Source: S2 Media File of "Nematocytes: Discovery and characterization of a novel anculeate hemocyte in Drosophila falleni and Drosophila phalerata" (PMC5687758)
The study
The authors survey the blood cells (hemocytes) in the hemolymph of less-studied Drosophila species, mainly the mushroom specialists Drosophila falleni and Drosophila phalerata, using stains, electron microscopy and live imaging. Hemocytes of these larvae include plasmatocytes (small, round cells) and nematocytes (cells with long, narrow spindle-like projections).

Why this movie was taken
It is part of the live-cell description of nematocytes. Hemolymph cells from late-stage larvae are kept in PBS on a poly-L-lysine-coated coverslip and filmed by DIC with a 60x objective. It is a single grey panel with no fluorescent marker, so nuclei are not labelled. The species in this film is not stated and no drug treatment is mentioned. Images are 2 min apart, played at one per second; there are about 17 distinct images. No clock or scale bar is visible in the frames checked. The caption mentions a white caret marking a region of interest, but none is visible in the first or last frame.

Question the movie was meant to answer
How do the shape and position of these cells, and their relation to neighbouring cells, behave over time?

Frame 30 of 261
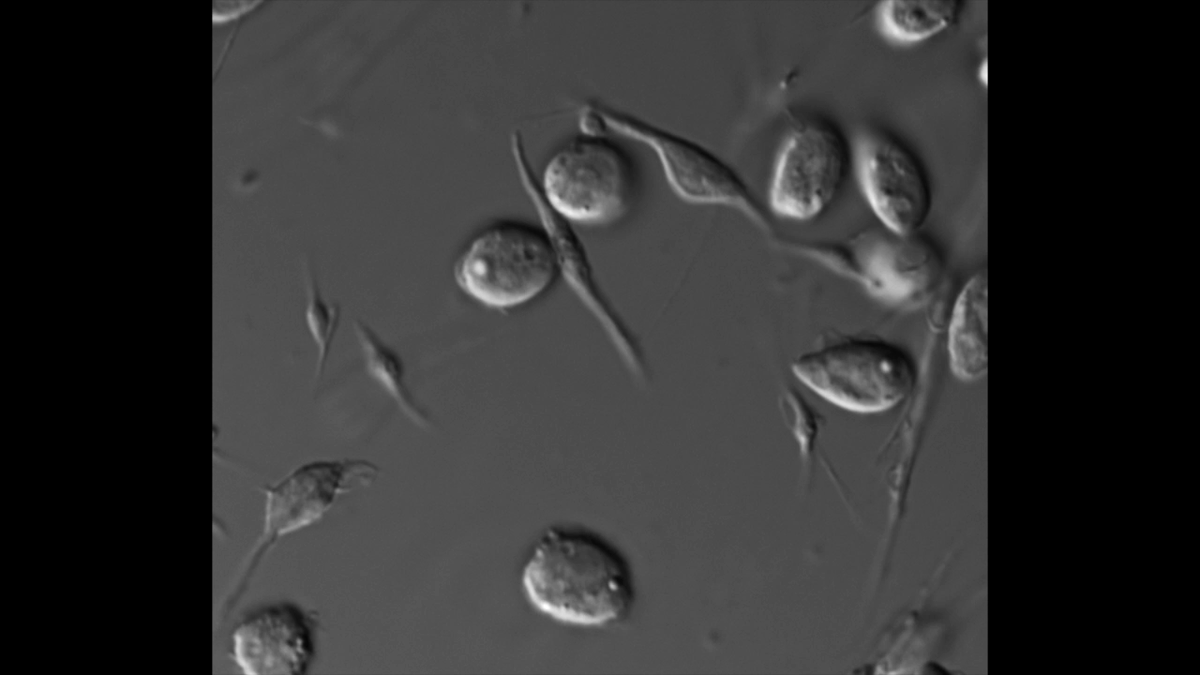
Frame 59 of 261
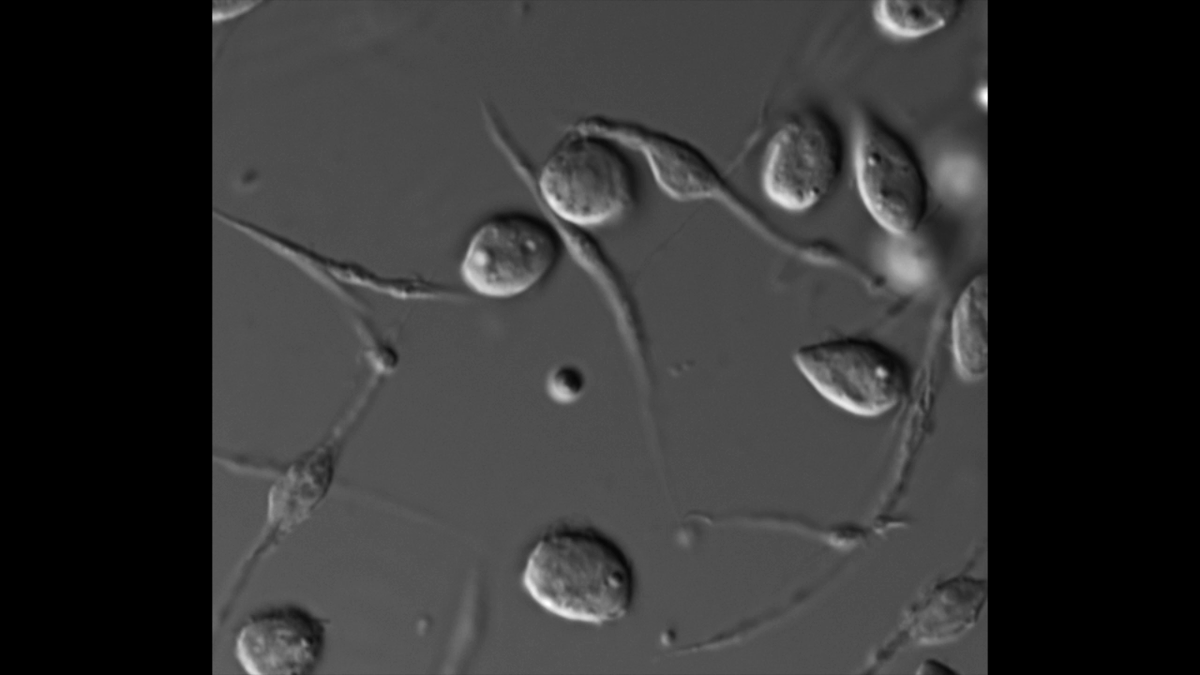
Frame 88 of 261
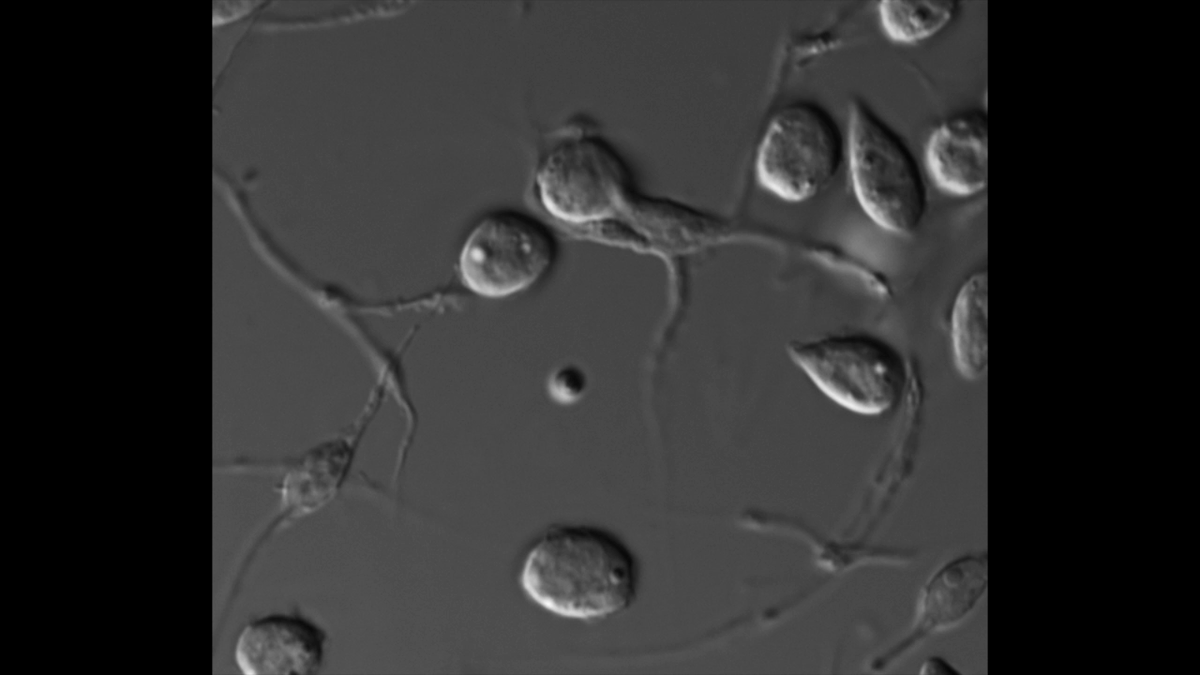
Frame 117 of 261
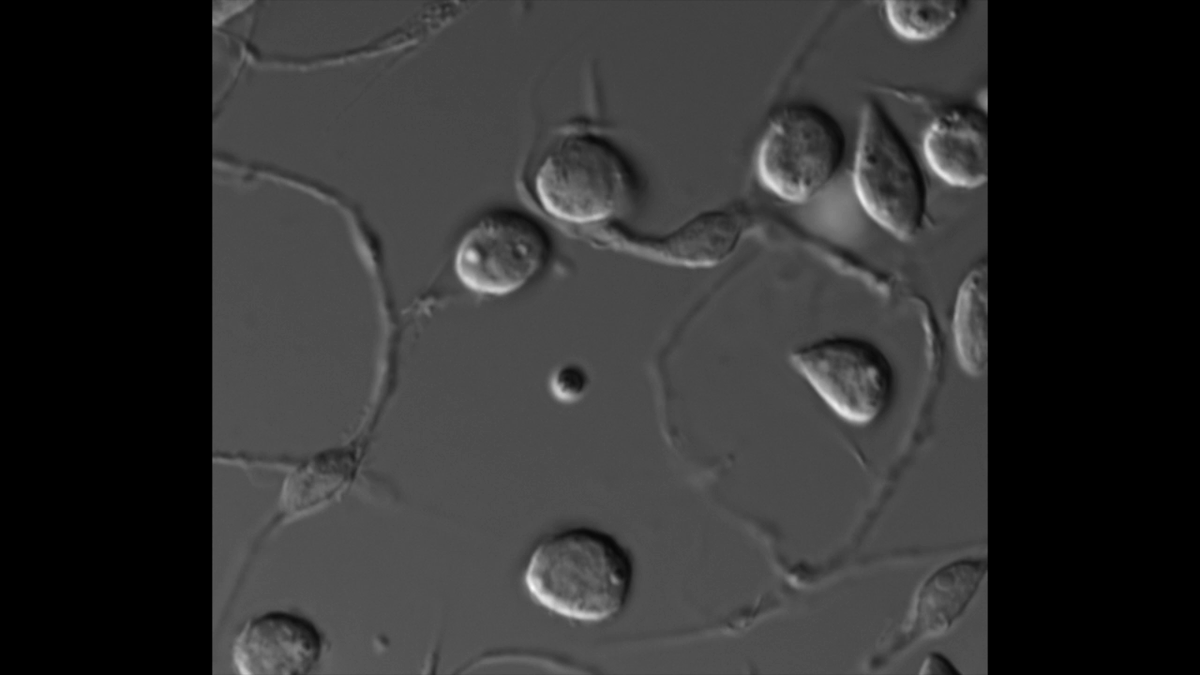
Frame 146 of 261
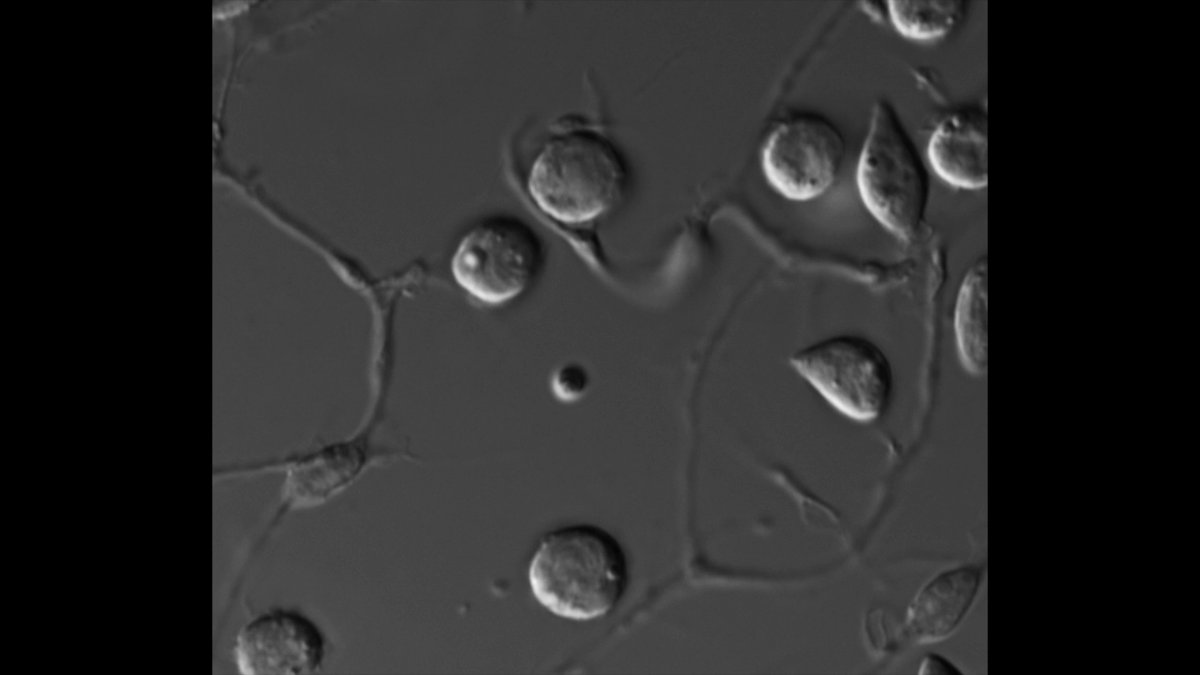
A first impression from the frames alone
Two nematocyte bodies become one branched mass, then a single distinct body. Seen: two separate spindle bodies at 59, one branched mass with several arms at 88, and one slim body with strands at 117. No second body is clearly visible leaving. Inference: cell fusion, one cell crawling over the other, or one body emptying into a strand. Fusion among nematocytes would be notable and could make larger or multinucleate cells. DIC at this interval cannot separate these options.

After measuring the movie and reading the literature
Two blood cells overlap; fusion not shown
Two spindle-shaped fly blood cells meet beneath a round cell and look like one branched mass in a single image, but a cleft remains over part of the contact and a second spindle-shaped piece lies beside the main body minutes later, so this one unlabelled event looks more like entangling than fusion, though it cannot exclude fusion.

What cannot be tested comes first. Fusion means joined membranes and mixed contents; this film has no label and one image every 2 min, so neither can be measured. The case is one pair of cells in three consecutive images: the file has nine distinct images.

What is seen. At 59-87 two spindles are separate. At 88-116 they form a branched figure under the round cell. It is not undivided: a dark cleft about 45 px long separates a thin lower process from the right body (129→38→116 across it, background 68), and the process's bright edge continues into the downward tail. Farther right no boundary is resolved. At 117-145 there is one plump body, two crossing strands and a faint long strand.

The outlined body area is 2410-2803 px² before, 4020 in the overlap image, and 2242-2887 afterwards in the four measurable images. This suggests no lasting pooling, but each outline was drawn once and the automatic check failed, and contents could sit in the arms. In one later image (204-232) a fat-middled element lies beside the body, unlike the uniform arm before contact; in the image before (175-203) it only tapers. It could be the left cell or a swollen arm. An out-of-focus image breaks the track.

Of two companion movies, one (S1) repeats the look: a contact shows two separate strands at 250 and 280, then a single cable at 308-337. This shows that a joined look can hide two strands, but the pair does not separate again by the end, so it does not prove that these cells stay unfused. S3 shows no body-body merger.

The source paper already reports such joining: a media caption that fits this file, apparently swapped with S2, says a cell has intertwined with or connected to a neighbour, and SEM shows intertwined cells with separate outlines. One panel, S7C, shows three nuclei in a chain in D. falleni, which leaves linked or shared bodies open. Fusion is documented in Zaprionus and D. ananassae and ex vivo in D. willistoni.

Verdict: the merged look in one image is real; the cause is undecided. Entangling is most likely (about 70%), fusion about 12%. Nothing new is established. Mixing differently labelled cells, already used in D. willistoni, would settle it.

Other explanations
1. Fusion, about 12%. For: partly unresolved contact; one prominent body at 117; S1 pair also ends as one cable; S7 Fig C shows three nuclei in a chain with seemingly continuous tubulin in D. falleni type-I cells, so linked nucleated bodies occur, although the panel does not show whether they share cytoplasm; fusion is documented in related species. Against: cleft; no clear lasting gain in outlined area (weak).
2. Left cell emptied or stretched into the strand, or broke, about 15%. For: long faint strand, 11 px wide; pinching of projections in Fig 7. Against: no break seen; the left cell already had such a tail.
3. Artefact (drift, focus, splicing), about 3%: small shifts and sharp key images count against it.
Separate sub-question, compatible with 1-2 and with entangling: the later spindle may be only a swelling in the right cell's arm, about 40%. For: it joins the body at its left end and tapers at 175-203. Against: the arm was uniform before contact.

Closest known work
PMC5687758 (source, opened; nearest): same cells, joining and intertwining reported; this pair and fusion are not discussed.
PMC10768004 (opened, passages): giant hemocytes of Zaprionus indianus and D. ananassae form by fusion of elongated hemocytes; nematocytes and anucleate fragments carry the same giant-cell marker. Other species.
PMC11011451 (opened, passages): D. willistoni hemocytes fuse ex vivo, shown by mixing BrdU-labelled and unlabelled cells, much like the mixing test the first reader proposes.
PMC4479215 (word search only): Z. indianus nematocytes; no match for fusion terms or time-lapse.
What is left as new: nothing established. Only the unproven possibility of fusion in this species.

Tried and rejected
Automatic body area by texture mask and opening: failed at all six settings, so hand outlines stand alone. DIC-integrated map of material: too streaked to quantify. First width traces picked up neighbouring cells (maxima 36-48 px); only the re-traced ones were used. The spindle trace at 233-261 missed the cell (amplitude 1-3 over most of it) and is discarded. The 146-174 image is out of focus at the body. The shift of the lower cell in the registration partly reflects its own shape change.

